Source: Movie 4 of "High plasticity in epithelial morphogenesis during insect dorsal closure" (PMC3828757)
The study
The authors film and stain beetle embryos during dorsal closure, the stage when the epidermal flanks close the back of the body and replace the extraembryonic tissue over the yolk. This beetle has two extraembryonic tissues, the serosa and the amnion. They compare wild type with embryos lacking serosal identity (Tc-zen1 RNAi).

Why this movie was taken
It is the tracked version of the wild-type dorsal view (Movie 3). The embryo is not RNAi-treated and ubiquitously expresses nuclear GFP (grey), which labels nuclei. Circles and trailing lines mark individually tracked nuclei, coloured by tissue: blue, serosa; orange, amnion; green, dorsal epidermis. The vitelline membrane around the embryo is autofluorescent. Single panel, dorsal view, anterior left; maximum-intensity projection of a 55 µm stack (5 µm steps), every 5 min at 25°C, clock 0 to 525 min. Scale bar 100 µm.

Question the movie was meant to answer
How do nuclei of each of the three tissues move over time, and do the tissues differ?

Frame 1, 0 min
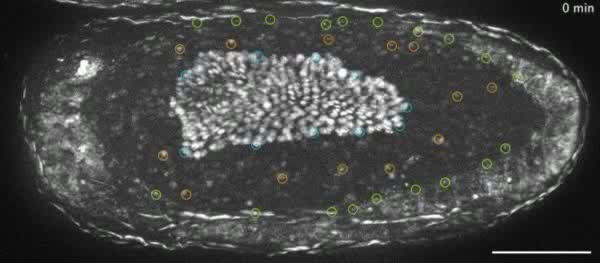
Late in embryogenesis, the back of this beetle embryo is a yolk surface still roofed by temporary extraembryonic tissue, which the epidermis must replace. From other work in Tribolium, the serosa first envelops the whole egg with large, flat cells. The amnion lies against it base to base as a bilayer, both tissues become polyploid, and after rupture they withdraw dorsally as one unit, apparently driven by the serosa. They later separate: the serosa crowds into a compact, hollow "dorsal organ" that sinks into the yolk and degenerates, and the amnion forms a second one nested with it (PMC4786423).

Here the rupture is already over and the serosa has withdrawn from most of the egg. Serosal nuclei are packed into a dense island about 230 µm long, broader anteriorly and tapering toward the posterior, with its tracked nuclei marking the rim. The surrounding amnion has sparse, faint nuclei, which suggests thin, spread cells over the yolk. The epidermal margins still lie far out on the flanks, roughly 190 µm apart at mid-body, so the back is wide open.

Tracking nuclei in each tissue will test whether serosa, amnion and epidermis move as one connected sheet or at different speeds and times. Nuclear paths reveal displacement, but not which tissue generates the force.

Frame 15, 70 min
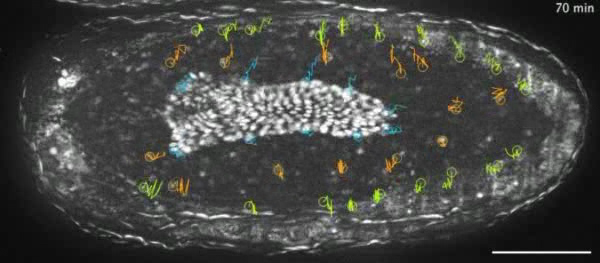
The serosa is still contracting, almost entirely across its width. At mid-body the nuclear island narrows from about 83 to 52 µm while its length barely changes, and about two thirds of this happens in the first 35 min. Its nuclei crowd into tighter rows, consistent with cells that narrow and probably deepen.

The narrowing is lopsided: one serosal edge moves inward by about 25 µm and the other hardly at all. Neighbouring amnion nuclei follow the mobile edge by roughly 15–30 µm, but the epidermis there generally moves less. The amnion's span therefore widens on that side, suggesting that it stretches or rearranges between them. A slight roll of the embryo could add to the asymmetry. Overall, the epidermal margins approach by only about 10–20 µm.

Back-and-forth zigzags in the amnion and epidermal tracks probably reflect body movements, rather than migration.

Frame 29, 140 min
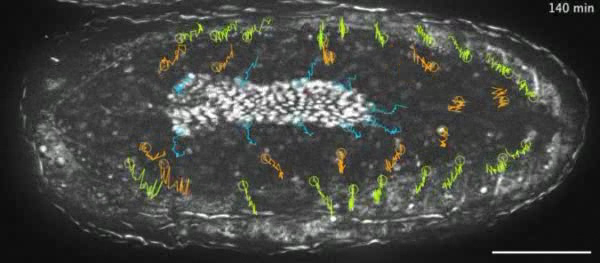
The serosa now compacts along its length as well as its width. Its nuclear island shortens from about 230 to 205 µm, mainly because the posterior tip steadily retracts, while its sides keep closing in: the mid-body narrows from about 52 to 43 µm and the broad anterior end by roughly a quarter. The crowded nuclei fit cells continuing to reduce their surface area, though any deepening is hidden in this projection.

Posterior amnion nuclei do not follow the retreating tip. The gap to the nearest tracked one grows by about 20 µm, so the amnion there probably stretches or rearranges rather than moving as a rigid sheet.

The asymmetry has reversed: on the previously quiet flank, serosa, amnion and epidermis all advance inward by about 10–25 µm, so they look mechanically coupled there. The opposite flank barely shifts. Slight roll could exaggerate this difference, but the epidermal margins also approach by about 20 µm at mid-body, so real closure is under way. Epidermal nuclei near the two ends also drift toward their respective poles.

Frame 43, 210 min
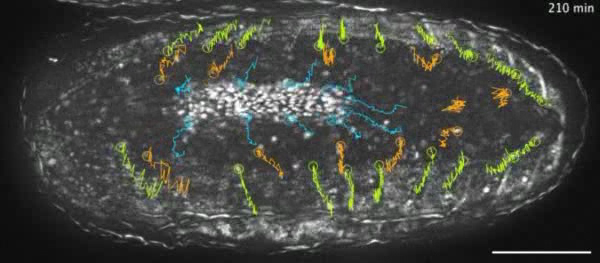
The epidermis now advances faster than most of the amnion ahead of it. At mid-body its margins close from about 145 to 120 µm apart. One flank's epidermis moves in about 15–20 µm, while neighbouring amnion nuclei move only 5–10 µm. Opposite, the epidermis gains about 10 µm and the nearest amnion nucleus hardly moves. The outer amnion is therefore narrowing, by cell shape change, rearrangement or tucking beneath the epidermis; nuclear tracks cannot say which. Because both flanks advance, embryo roll alone cannot explain this closure.

The serosa compacts further, now mainly along its length, from about 205 to 175 µm. Its middle narrows only slightly, from roughly 43 to 38 µm. Later in the interval its rim and anterior nuclei dim and blur while central ones stay brighter. That suggests the edges have begun to sink or curl into the yolk, so part of the apparent shrinkage may be internalization. Signal loss could contribute.

Its posterior tip still retreats from the amnion behind it, where one nucleus drifts about 15 µm poleward, as does the posterior epidermis.

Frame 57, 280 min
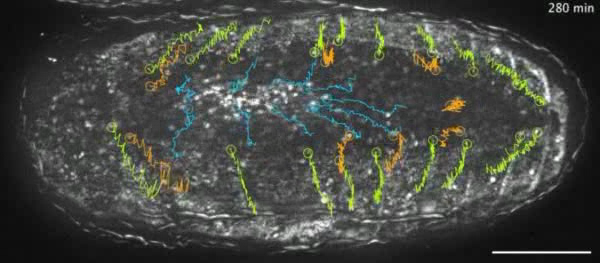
The serosa is now probably being internalized as a whole, leaving the surface as the dorsal organ. Its nuclei stay densely packed until about 235 min, with the anterior end loosening first. From about 245 min the centre dims and thins too, and by 280 min the island is a looser band with roughly 40% fewer nuclei resolved than at 210 min. Spreading cells would enlarge the island, but it shrinks, and its posterior tip retracts by a further 30 µm or so. Epidermal nuclei remain as sharp and numerous as before, so general bleaching or loss of focus is unlikely. Sinking into the yolk, beyond imaging depth, fits best; degeneration could contribute, but no nuclear fragmentation is resolved.

The epidermis keeps closing, from about 120 to 100 µm apart at mid-body, without obvious acceleration. It moves roughly 10–15 µm there and 15–25 µm anteriorly, where nuclei also drift headward. The amnion's response is uneven: on one anterior flank it keeps pace with the epidermis, while on the other the epidermis gains on it. Several amnion tracks end, so those cells' fate is unknown.

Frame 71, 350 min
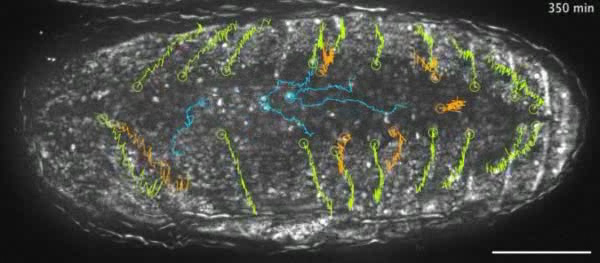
The serosa is now leaving the surface while its remaining cells converge. Its loosened band persists to about 295 min, then loses many of its nuclei from view within a single 5-min step and is sparse by 350 min. Epidermal nuclei nearby change little in that step, so the loss is largely serosal, although a small focus shift could sharpen it. Many serosal tracks end over this period. Of those left, the anterior nucleus moves about 12 µm back while posterior ones move about 5–35 µm forward. This inward convergence with loss of nuclei fits the dorsal organ folding into the yolk, although degeneration could contribute.

The epidermis keeps advancing from both flanks, to about 80 µm apart at mid-body and from roughly 95 to 65 µm apart more anteriorly. Its mid-body pace barely changes as the serosa disappears.

The amnion lags unevenly, moving about 10 µm on one flank and 0–8 µm on the other, so it still narrows. Its posterior midline nucleus now drifts about 11 µm forward, mostly after 325 min, while neighbouring epidermis hardly moves lengthwise, so it is perhaps drawn toward the sinking serosa. Anterior amnion tracks end without revealing those cells' fate.

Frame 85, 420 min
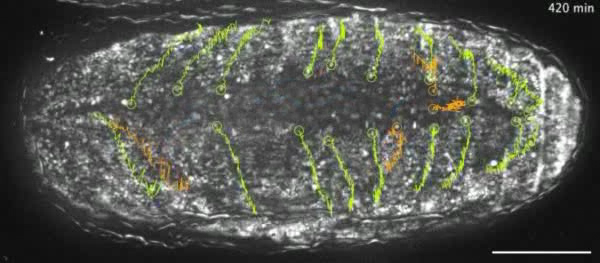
Closure is now mainly epidermal advance over a remaining amnion, with the last followed serosal nuclei gone. The anterior serosal nucleus moves about 10 µm backward and the posterior ones about 6–12 µm forward, continuing to converge until every serosal track ends between about 370 and 410 min. That fits the dorsal organ's final descent into the yolk, though ended tracks cannot show the cells' fate.

The epidermis keeps its pace, narrowing the gap at mid-body from about 80 to 58 µm, so it probably does not need ongoing pull from surface serosa. The gap is smaller toward both ends, closing from about 64 to 36 µm anteriorly and from 48 to about 20 µm posteriorly. The opening is therefore sealing toward a central, probably amnion-covered lens.

Amnion nuclei move inward unevenly, by about 5–15 µm. The posterior midline nucleus drifts about 7 µm forward, mostly before 385 min. Many epidermal nuclei drift forward too, by 3–6 µm at mid-body and 0–4 µm beside it, so whole-embryo drift explains at least part of its motion. Pull from the sinking serosa is neither shown nor excluded.

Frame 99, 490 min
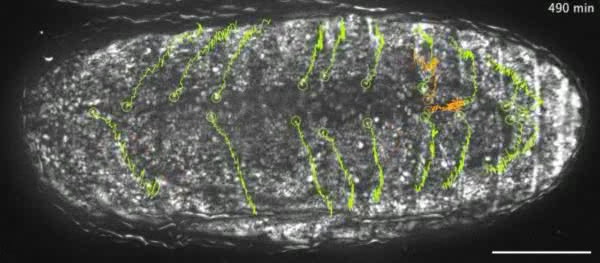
The epidermis is carrying closure into its last stage at an undiminished pace, over an hour after the last tracked serosal nucleus was lost. Its tracked margins approach from about 58 to 37 µm apart at mid-body and from 36 to 20 µm anteriorly, with both flanks advancing, so the opening keeps sealing as a lens. This strengthens the view that the flanks do not need pull from surface serosa, although pull from the remaining amnion or internalized tissue remains possible.

The amnion is now squeezed toward the midline. In its posterior part, one nucleus moves inward about 9 µm, matching the epidermis behind it. From the opposite flank, the epidermis gains on the midline amnion nucleus, cutting their separation from roughly 22 to 7 µm. The amnion is probably narrowing or tucking under. Two other amnion tracks end around 450–465 min, which is compatible with internalization but does not prove it.

The midline nucleus drifts about 5 µm forward, no more than the neighbouring epidermis (about 6–8 µm), so whole-embryo movement is enough to explain it here.

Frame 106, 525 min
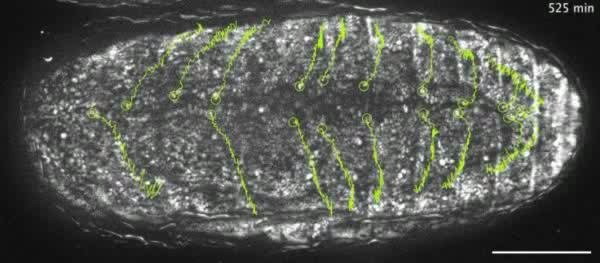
The epidermis is still closing the back, but more slowly and unevenly. Tracked nuclei from opposite flanks approach from about 39 to 33 µm just behind mid-body, 29 to 24 µm more posteriorly and 20 to 15 µm anteriorly. The mid-body pair I have been following stays about 37 µm apart, so the "undiminished pace" of my last note does not persist everywhere. Nuclei near the poles barely move, consistent with flanks that have nearly met there. A dim midline strip remains, so complete closure is not shown.

The last two amnion tracks persist to 520 min and are gone at 525 min. With the epidermis converging around them, tucking beneath it is plausible, but an abrupt track ending shows neither internalization nor death.

Across the movie, the tissues clearly differ: the serosa compacts and leaves the surface first, the amnion lags and narrows, and the epidermis advances beyond the serosa's disappearance. The movie cannot say which tissue supplies the force.

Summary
Dorsal closure here replaces temporary extraembryonic tissue over the yolk with epidermis, in overlapping phases. The serosa, already a dense island at 0 min, first narrows (from about 83 to 52 µm at mid-body by 70 min, then more slowly to about 43 µm by 140 min). From about 70 min it also shortens, from about 230 to 175 µm by 210 min, mainly because its posterior tip retracts. Its crowded nuclei fit cells reducing their surface area and probably deepening. From about 245 min they thin out, drop sharply in number between 295 and 300 min, and the last serosal tracks end by about 410 min, which fits a dorsal organ sinking into the yolk.

The amnion moves inward unevenly and narrows between serosa and epidermis. Its last tracks are gone at 525 min; tucking under is plausible but unseen. In other Tribolium embryos the amnion forms its own dorsal organ (PMC4786423). Epidermal flanks approach from about 190 to 145 µm apart at mid-body by 140 min, 100 by 280 min, 58 by 420 min and 37 by 490 min, then slow. The opening narrows as a lens, with the ends ahead of the middle. A dim midline strip remains at 525 min, so full closure is not shown.

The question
The tissues do differ, and for nuclear displacement the movie answers clearly. Serosal nuclei converge inward and then forward (0–280 min) and disappear first. Epidermal nuclei travel inward for hours, fanning toward the poles, and continue after serosal loss (280, 420 and 525 min). Amnion nuclei are mixed: flank nuclei partly follow the epidermis, while the posterior midline nucleus stays nearly in place until about 280 min and later drifts forward.

The answer is partial for tissue behaviour. Amnion fate, depth and force are unresolved: tracks are few, many end early, and the projection flattens depth. This is one embryo, and it may roll or drift.

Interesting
Serosal compaction is biased forward: by 280 min the posterior tip retracts roughly 90 µm, while the anterior end shifts only about 10–20 µm lengthwise. The anterior end may be anchored, or contractility may be graded. I am confident of the motion, not the cause. Local laser cuts and myosin imaging could separate these.

Tracked mid-body epidermis closes at about 0.3 µm/min until 490 min, with no obvious change as the serosa disappears. In the same study's movie of a serosa-less Tc-zen1 RNAi embryo, the flanks still meet, at up to about 0.6 µm/min, so closure does not require a serosa there. Other work finds that the serosa makes withdrawal more robust and efficient (PMC4786423). The epidermis or amnion may drive closure, or internalized serosa may still pull. I am fairly confident of the pace and unsure of the driver. Ablating each tissue before and after serosal loss would test this.

Zigzags are strong in early epidermal and amnion tracks (typical steps of 2–5 µm in the first two hours), but later path segments are smoother (under 0.5 µm in the last hour). Body or yolk movements may subside, or the closing tissue may stiffen. My confidence is moderate, since 5-min sampling can miss or distort fast rhythms. Second-scale imaging, with and without muscle activity blocked, would help.

